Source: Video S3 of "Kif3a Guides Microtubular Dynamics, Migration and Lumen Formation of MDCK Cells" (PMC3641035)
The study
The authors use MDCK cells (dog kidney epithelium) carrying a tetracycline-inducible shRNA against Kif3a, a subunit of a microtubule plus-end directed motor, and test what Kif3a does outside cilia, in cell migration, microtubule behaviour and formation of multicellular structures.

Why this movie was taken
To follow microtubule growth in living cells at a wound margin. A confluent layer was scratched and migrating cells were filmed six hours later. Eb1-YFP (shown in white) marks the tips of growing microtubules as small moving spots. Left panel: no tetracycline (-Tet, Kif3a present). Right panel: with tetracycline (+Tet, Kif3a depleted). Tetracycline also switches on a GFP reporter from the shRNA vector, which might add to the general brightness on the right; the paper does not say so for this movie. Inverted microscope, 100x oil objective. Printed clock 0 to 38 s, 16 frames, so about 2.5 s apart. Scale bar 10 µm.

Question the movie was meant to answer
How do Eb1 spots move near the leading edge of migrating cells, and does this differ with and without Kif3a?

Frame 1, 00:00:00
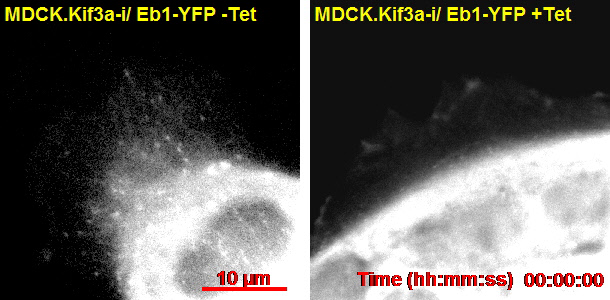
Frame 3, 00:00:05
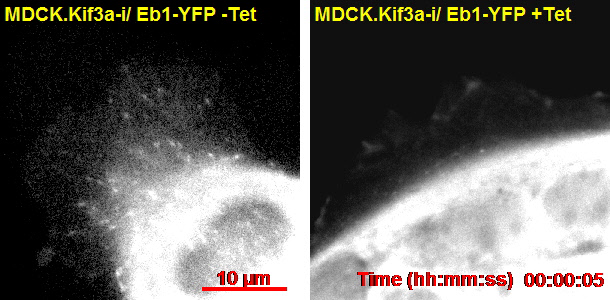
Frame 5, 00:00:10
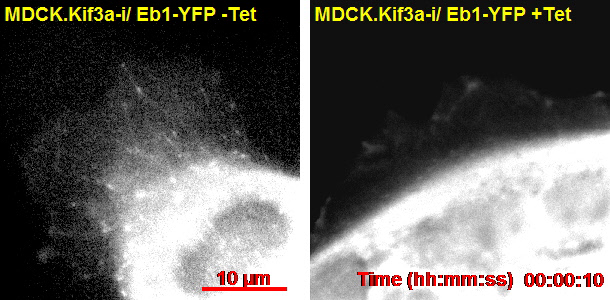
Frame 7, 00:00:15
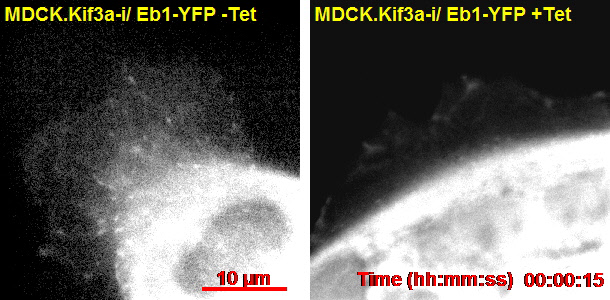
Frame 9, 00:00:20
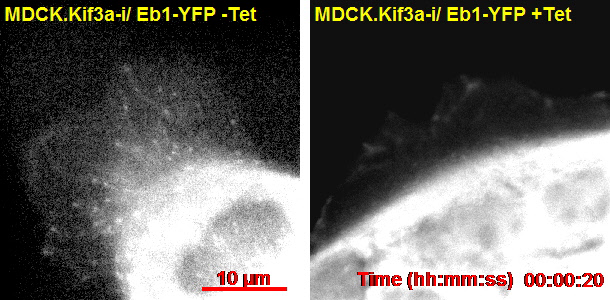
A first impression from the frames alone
Growing ends repeatedly arrive at, and fade from, the same small site at the front. Seen: an Eb1 spot reaches this point by 2 s and fades. A faint spot or line end is there again at about 10-12 s, and the leading comet arrives at about 17-23 s and stalls, leaving a weak spot to about 30 s. By eye these positions agree to roughly 0.5 µm, while much of the adjacent edge receives no comet. The notes treat this as shared tracks plus slowing at the edge, but a shared end point is a separate observation. Established: in other cells microtubules are guided to and captured at focal adhesions and cortical platforms, where growth often stops. Inference: this may be a capture or catastrophe site, possibly an adhesion, and the weak residual spot could be an end held there. One microtubule regrowing along its own line could give the same pattern.

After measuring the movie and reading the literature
Two microtubule ends stop at one edge point
In one cell, two of three growing microtubule tips that followed the same line stopped within about 0.3 µm of each other near the front edge, which a shared track running into the edge can explain; nothing in the movie shows, or could rule out, a special capture site.

Said first: the tests that would show a special site cannot be run here (no adhesion, APC or tubulin marker, no z-stack, almost no comets in the +Tet protrusion), and the clustering test that could be run gave no support. What remains is 2 of 3 comets on one track in one cell.

A kymograph along the front line shows three Eb1 comets on one track. Comet A reaches the site by frame 2 and dims. Comet B, already visible about 4.6 µm behind A, travels at 0.25 µm/s, reaches the site at frames 9-10, slows to 0.06 µm/s and fades by about 30 s. Comet C is slower and is lost about 1.5 µm short. The spot at 10-12 s is above noise (SNR 6.2 and 4.8), but no comet travels up to it; it is probably A's end creeping on or regrowing (inferred). A and B lie 0.12-0.75 µm apart. Drift is negligible; display gain is not constant, so I relied on positions. Since A and B coexist in frame 2, they are two ends, not one microtubule regrowing.

The site lies 0.5-1.2 µm inside the cell edge, depending on how the edge is drawn. Two microtubules guided along one line to the edge would end close together. This is my preferred reading, about 60%, and its cause is untested. Against it, only 4-8 of 22 tracked comets end within 1 µm of the edge, so the edge is not a general stop, and C stopped earlier on the same line. Against a special site, end pairs within 0.5 µm are no more frequent than chance: 2 against 1.8 (P=0.57) and 2 against 2.1 (P=0.66). Five would have been needed for significance, so a single true site would be missed.

A capture or catastrophe site keeps about 25%. The paper's fixed cells show APC on microtubule ends at protrusion tips, lost without Kif3a, and APC with KIF2A at the edge destabilises ends in another kidney line (PMC11617872). In the tubulin movie, ends reach one protrusion tip twice about 0.5 µm apart, which fits either view.

Nearest opened work is PMC4995097: growth is almost 2.5 times slower at the margin of HeLa cells. Fig. 4A appears to project this same cell, so the line is in print; the order of arrivals is not, and the text does not discuss it. Figs 2, 3, S1 and S2 add no dynamics.

Conclusion: a real, small, single-cell observation with an ordinary likely explanation. Longer, faster imaging with tubulin and APC or adhesion markers would decide.

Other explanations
1. Specific cortical capture or catastrophe site (APC, CLASP/LL5beta/KANK or adhesion), about 25%. For: APC clusters on microtubule ends at tips of -Tet protrusions (Fig. S1E), Kif3a-YFP patches at protrusions (Fig. 2B), weak residue to about 30 s, and most other comets do not end at the edge. Against: two ends only, no marker, clustering P=0.57 and 0.66 (low power). Cannot be excluded.
2. Pure coincidence of two end points on one line, about 10%: chance of such a pair 0.39 on this track, but B's slowing there speaks against it.
3. One microtubule regrowing along its own line, under 5% for A versus B: in frame 2 A is at the site (SNR 11.5) while B is a bright comet (SNR 8.4) about 4.6 µm behind; B and C coexist in frames 8-13. It may explain the frame 5-6 spot.
4. Tip leaving the focal plane, few per cent: B is still fitted (SNR about 5) in frames 11-13; no z data, not excluded.
5. Gain, drift or splice artefact: rejected (drift <=0.05 px, frames all differ, no such lines in kymographs offset 8 px).
6. Fixed bright spot at the edge: unlikely; local contrast is weak in frames 1, 14 and 15 and the fitted spot moves, though contrast is positive in most other frames.

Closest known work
Nearest opened: PMC4995097 (passages): HeLa, EB3; growth almost 2.5 times slower at the cell margin, with KANK1/CLASP/LL5beta complexes near adhesions. Same: slowing near the edge. Differs: cell type, markers, many cells; the passages read do not show two ends at one point. What is left as new is only one example of two successive ends on one track at one place in an MDCK cell.
PMC11617872 (passages): LLC-PK1 kidney cells; APC-KIF2A clusters at the cell edge destabilise plus ends; kinesin-2 carries APC to the edge. Nearest candidate mechanism, with markers.
PMC6035287 (passages): CLASP and barrier-induced catastrophe in vitro, rescue at leading edges as cited work.
PMC12718634 (passages): microtubule targeting of adhesions in B16-F1; cites Kaverina 1999.
PMC3641035 (source, opened).
Recalled only, not found: Efimov 2008, Mimori-Kiyosue 2005. Repeated targeting of one adhesion is classical there (established knowledge, not checked).

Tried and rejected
Tests the claim needs: (a) do ends cluster beyond chance - run twice, no (P=0.57, 0.66), but at least 5 pairs were needed for P<0.05; (b) do comets in general stop at the edge - run, no: 4-8 of 22 within 1 µm, 7-11 of 22 beyond 3 µm (ends over the cell body are included); (c) marker for adhesion/APC/CLASP, tubulin, z-stack, +Tet comparison - cannot be run here.
Automatic tracking gave 28 tracks against 7-15 in frame-shuffled controls, so a quarter to a half may be chance links; this weakens all automatic end counts. Kymograph ends were read by hand, not blind. Brightness decay dropped because of gain. Peaks in frames 13-16 are near noise. S4 edge threshold followed the microtubule. Searches for the adhesion-catastrophe and CLASP classics did not return them.

